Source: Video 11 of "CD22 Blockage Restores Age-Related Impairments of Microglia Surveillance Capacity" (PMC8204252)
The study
The authors use two-photon microscopy to film microglia, the brain's resident immune cells, in freshly cut, living hippocampal slices from adult (7-8 months) and aged (13-16 months) male mice. They test whether an antibody blocking the surface receptor CD22 affects microglial shape and process movement.

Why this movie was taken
It is the adult control condition. The slice, from a CX3CR1-GFP reporter mouse whose microglia express GFP (shown in white), was kept for at least 90 min in 5 µg/ml IgG isotype control antibody before imaging. One microglia in the CA1 region, more than 80 µm deep, was centred; neighbouring cells are also visible. Each frame is a maximum projection of a stack about 60 µm deep, in a field about 130 µm wide. Frames were aligned in x and y, which can leave black margins. There are 8 frames, about 3 min apart, from 0 to 21 min (printed clock). Single panel, labelled 'adult IgG'. Scale bar 20 µm.

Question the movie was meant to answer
What do the microglia and their processes look like, and how, if at all, do they change over time in an adult slice given control antibody?

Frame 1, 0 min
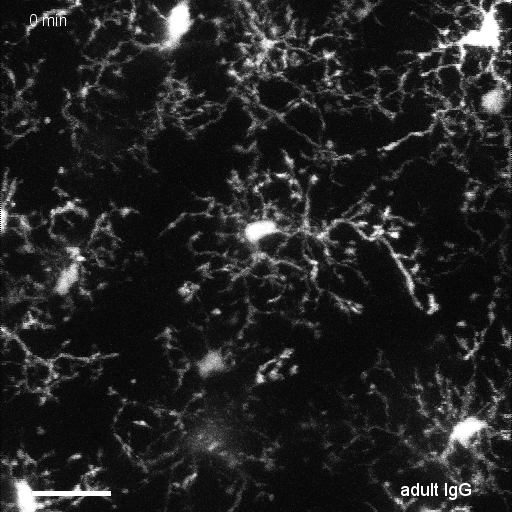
Microglia, the resident macrophages of the brain, tile this CA1 tissue by each holding its own territory. A small soma sends out branched processes whose tips, in healthy brain, continually extend and retract through actin remodelling, sampling synapses, debris and purines such as ATP that leak from damaged cells. CX3CR1-driven GFP fills the cytoplasm, so it reports cell shape rather than activity. CD22 is a sialic-acid-binding receptor that restrains microglial activation and phagocytosis and, in other work, rises in the aged brain (PMC7296093). The isotype IgG should not bind it, so this adult slice gives baseline shape and motility for comparison, although IgG could still engage Fc receptors.

At 0 min the cells are in a ramified, surveying form. The central microglia has a compact oval soma about 8-9 µm long and a dense arbor reaching tens of micrometres, and its neighbours fill adjacent domains with limited overlap. None looks amoeboid, and no shared convergence of processes suggests a focal injury. The central arbor is uneven: one thick, sparsely branched process runs far out to a hooked end, and several tips are swollen. These may be growing or phagocytic endings, or a mild response to slicing; only later frames can show which are moving. Dimmer somata probably lie deeper or only partly within the stack.

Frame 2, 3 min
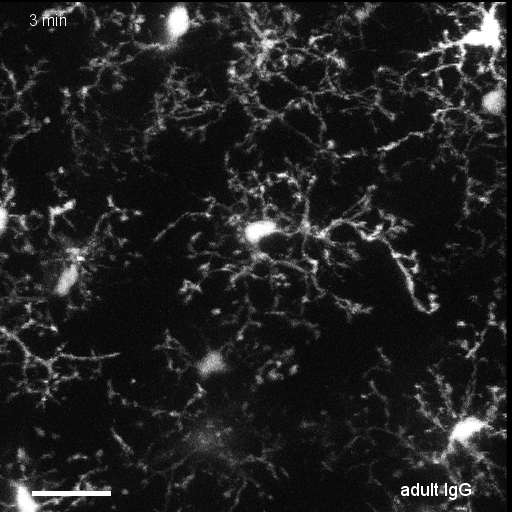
The microglia are surveying: they rebuild their fine endings within 3 min while somata and main branches stay put. In the central cell, the swollen tips clustered beside the base of the hooked process have reshaped into thinner, spread twigs, so at least these were short-lived motile endings rather than fixed swellings. A stout, pointed ending facing the upper neighbour has likewise broken up into a fine mesh. The hooked end now joins its shaft through a continuous curve, the nearby oblique branch has thickened without clearly lengthening, and a thin process on the opposite side of the soma carries its faint tip about 2 µm farther out while its outer part fills with cytoplasm. That net rate, below 1 µm/min, is slower than the 2.4 µm/min mean measured at finer time steps in other hippocampal slices (PMC4634193), as expected if reversals within 3 min go unseen. Local actin assembly probably drives it.

Other endings are lost: a faint process extending from the upper neighbour toward the central cell has largely gone, and a bright process cluster below the central soma has lost about 40% of its signal. These could be retractions or movement out of the imaged depth. Gains and losses are scattered with no common target, which fits baseline surveillance better than an injury response.

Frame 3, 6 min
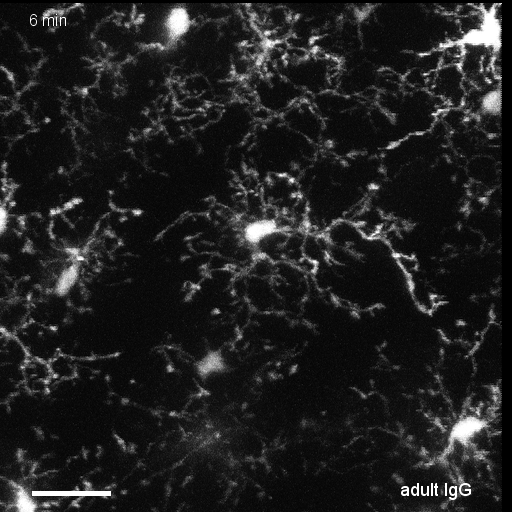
The microglia keep surveying with a stable framework: somata and thick branches hold position while the fine endings turn over. In the central cell, the branch rising beside the soma withdraws its club-shaped end by about 5 µm, nearly 2 µm/min, leaving a short stump. Meanwhile a lower branch on the hooked process's side carries its tip about 3-4 µm farther out, near 1 µm/min, and the hook has reshaped into a short, forked ending. The oblique branch changes differently: its tip rounds into a bright bulb without advancing, while its shaft looks fainter. Cytoplasm may be gathering at a paused or sampling tip, but GFP cannot show whether it has engulfed anything.

The twigs beside the hooked process's base have merged into a more diffuse fan. The process cluster below the soma has faded further, but its pieces dim in place rather than shorten, and one upper-edge soma is dimming too, so drift out of the imaged depth explains this loss at least as well as retraction. A thick-tipped process from the bright upper-edge cell still faces a thin process of the upper neighbour across a narrow gap, consistent with maintained territories. Growth and loss still share no common target.

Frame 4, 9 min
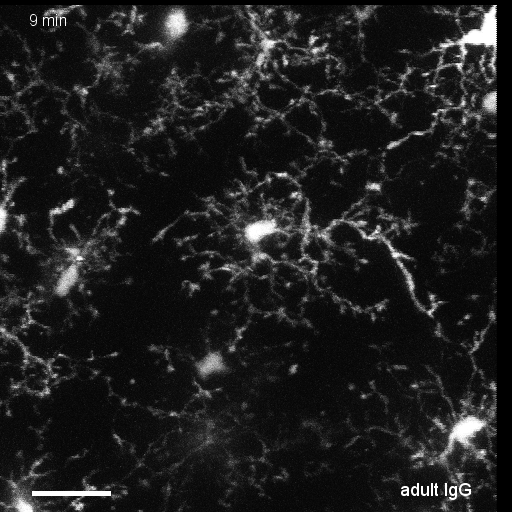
The microglia keep turning over fine twigs on a stable scaffold. On the central cell's hooked process, a looped side branch seen at 6 min has become a single, straighter twig, and the fork at its far end has shrunk, so both behave as short-lived probes, probably reshaped by local actin turnover. A faint thread now trails beyond the hook's bend. The branch rising beside the soma looks thicker and more continuous but has not regained its lost end.

The bulb on the oblique branch stays in place, broad and bright, while the neck behind it has thinned to a narrow strand. This supports a paused ending holding cytoplasm, but still does not show uptake. Facing it, the bright upper-edge cell's thick tip is stationary, yet the faint beads below it now form a continuous thin thread ending near the bulb, with a fine side arm. This may be probing at the territorial border; the projection cannot prove contact. Elsewhere, twigs change without a shared target, consistent with surveillance.

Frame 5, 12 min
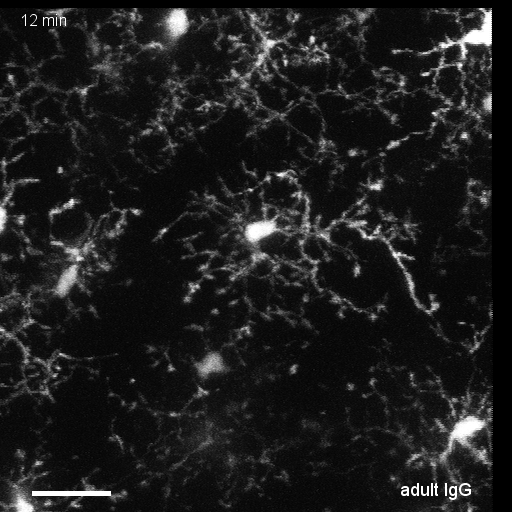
The microglia keep exchanging twigs on a stable scaffold, and some probes from the last interval are already gone. The thread below the bright upper-edge cell's thick tip has broken into faint beads and largely lost its side arm, so the suspected border probing was brief and built no lasting bridge, though part of it may have left the imaged depth. The tip itself stays put and rounds up, while the upper neighbour's thin process facing it collapses into a compact bulb.

In the central cell, the oblique branch's bulb turns irregular and spiky while its shaft looks thicker again. That reversal fits a paused ending resuming exploration, probably through new actin protrusions, better than steady retraction. Below the hooked process's base, a swollen tip now sits about 3 µm away on a more continuous shaft, while the hook's end bends up again. Beside the bright upper-edge cell, a long thin process becomes continuous by linking up with a fragment that was already faintly visible, so its middle has refilled or come into depth rather than the whole length having grown. No common target emerges.

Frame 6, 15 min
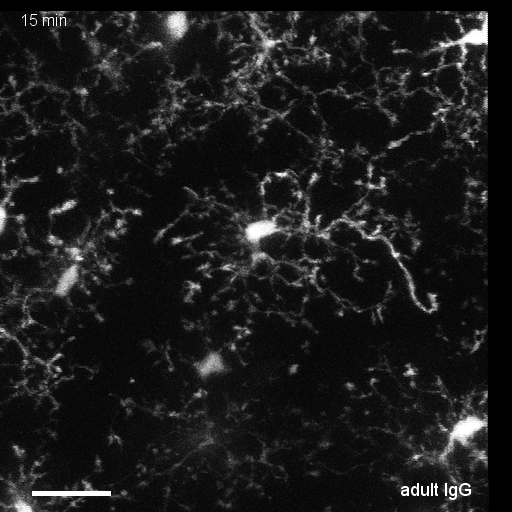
The central microglia switches several paused endings back to exploration. The oblique branch's spiky bulb has opened into separate arms, one rising about 5 µm toward the bright upper-edge cell's thick tip, while its shaft is thin again. Stored cytoplasm was probably spent on actin-driven arms; this supports a resuming probe rather than a fixed engulfing cup. The thick tip does not advance, and only faint material lies between them. The upper neighbour's compact bulb also loosens into a fan. The branch rising beside the soma regrows a club-ended arm of roughly 5 µm, along the course of the one it lost between 3 and 6 min, so it is revisiting a site it had sampled before. The lower branch sends one arm up and two short fingers outward.

Elsewhere the same cell withdraws probes: the hooked process's side twig thins to a faint stub, its end becomes a smooth hook, and the thread beyond it has nearly disappeared. The long thin process beside the upper-edge cell is interrupted again, although its far fragment stays as bright as before, so this may be a thin arm moving in and out of the imaged depth. Somata and main branches hold, and growth is still roughly balanced by loss, as in surveillance.

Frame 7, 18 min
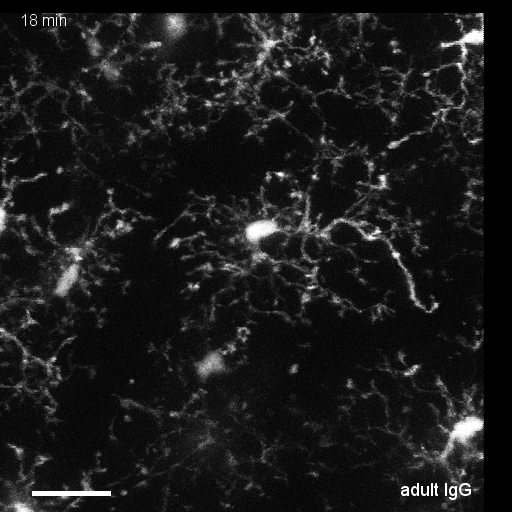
The central microglia refocuses several of the arms it had just opened, so its probes cycle between spreading and rounding up within one or two frames. On the oblique branch, the rising arm persists, but its base thins and its wisp toward the upper-edge cell's thick tip breaks to a bead. A sister arm swells into a bright knob. Cytoplasm probably shifted between competing arms, though GFP shows neither flow nor uptake. The upper neighbour's diffuse endings spread into a web that now meets the rising arm in projection, a possible border encounter; the thick tip stays put. Beside the soma, the club-ended arm shrinks to a bead on a thin neck without advancing.

The hooked process begins to lose its end: the upturned limb of the hook, about 2.5 µm, largely disappears, and the side twig is reduced to a swelling on the shaft. Near the dim soma below, a bent, beaded ending closes into a ring about 4 µm across. Gains and losses remain dispersed, consistent with surveillance. One upper-edge soma, dimming since early in the recording, drops further while two blurred somata emerge near it, so the imaged depth is shifting and may explain some process losses.

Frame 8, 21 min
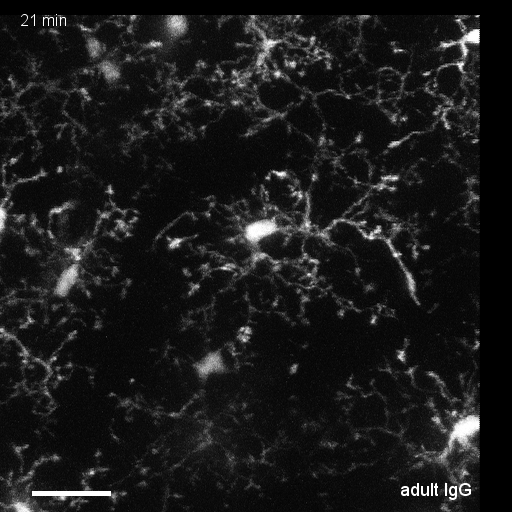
The central microglia loses the rest of the curved end of its longest probe while keeping the supporting scaffold. After shedding its upturned limb by 18 min, the hooked process loses about 5-6 µm more, roughly 2 µm/min, and its remaining shaft straightens and swells just behind a tapered tip. That shape suggests true retraction, probably as the actin-supported tip collapses. However, the shaft's total GFP does not rise, so the swelling gives no sign that the lost end's cytoplasm was drawn back, and a faint streak along the old bend leaves exit from the imaged depth possible.

The oblique branch spreads its bright knob into two short parallel fingers, continuing its cycle of rounding and probing, while its rising arm thins. On the opposite side of the soma, an ending that has been filling since 15 min swells into a bright, spiky bulb. Near the dim soma below, the ring-shaped ending becomes a compact cluster of beads about 4 µm wide. That could be a phagocytic cup closing or a ruffling tip folding up; GFP shows no cargo.

The bright upper-edge cell's descending process fades beyond its branch point, yet the thick tip it appears to supply stays bright, so a depth shift is likely there. Over 21 min, somata did not migrate, fine endings turned over within minutes and no shared target emerged: this adult control remains in surveillance.

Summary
Microglia survey brain tissue by holding the soma and main branches steady while fine endings extend, pause and retract, probably through local actin remodelling. At 0 min the CA1 microglia are ramified and occupy adjacent domains with limited overlap. In every 3 min interval around the central cell, roughly a quarter of the bright process area is replaced. By 3 min this cell has reshaped swollen tips into thinner twigs and extended a process about 2 µm; by 6 min a lower branch has gained 3-4 µm while the branch rising beside the soma has lost about 5 µm, regrown along the same course by 15 min.

The oblique branch cycles: its tip rounds into a bulb (6-9 min), turns spiky (12 min), opens into arms (15 min), gathers one arm into a knob (18 min) and forms two short fingers (21 min). The hooked process remodels and then loses its side twig by 18 min, and loses its curved end in steps from 18 to 21 min. Somata do not migrate, and gains and losses remain scattered. GFP reports shape only, so signalling and uptake were not measured.

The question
Adult microglia in control IgG are ramified, with compact somata and branched arbors, and they remodel fine endings every few minutes without migrating or becoming amoeboid. The 0, 6, 15 and 21 min frames show the stable framework and changing tips best. No focal convergence appears, which fits surveillance. In the same study's cytochalasin B recording, turnover measured the same way falls from about 25% to about 15% per interval, so actin-dependent motility probably accounts for part of what is seen here.

The movie answers the descriptive question clearly for the central cell and partly for its neighbours. One upper-edge soma fades through the recording while two blurred somata emerge nearby, so the imaged depth shifts and some apparent losses, such as the cluster below the central soma that dims in place, may not be retractions. Alignment also crops the edges, and three-minute sampling misses faster events. One slice cannot show typical adult motility, and without anti-CD22 or aged slices it says nothing about CD22 or ageing.

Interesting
1. The oblique branch's tip alternates between a bulb and several arms over 6-21 min, and the branch rising beside the soma revisits a site it left at least 9 min earlier. Tips may store cytoplasm while pausing, then spend it on new probes. The shape cycle is fairly certain, the mechanism a guess. Faster volumetric imaging with an actin reporter, with and without an actin inhibitor, would test it.

2. The hooked process keeps its main shaft throughout but loses its hook, first the upturned limb by 18 min and then the bend by 21 min, leaving a thicker shaft with a tapered tip. This could be retraction or lost contact with a target, but the shaft gains no total signal and had been fading for most of the recording, so departure from the imaged depth is a serious alternative. Single-plane stacks, a membrane label and labelled synapses or vessels would distinguish these.

3. Near the dim soma below the central cell, a bent, beaded ending closes into a ring about 4 µm across by 18 min and becomes a compact bead cluster by 21 min. It could be a closing phagocytic cup or a folded ruffle; confidence in uptake is low. Labelled synaptic material or apoptotic debris, with a lysosomal marker, would test it.

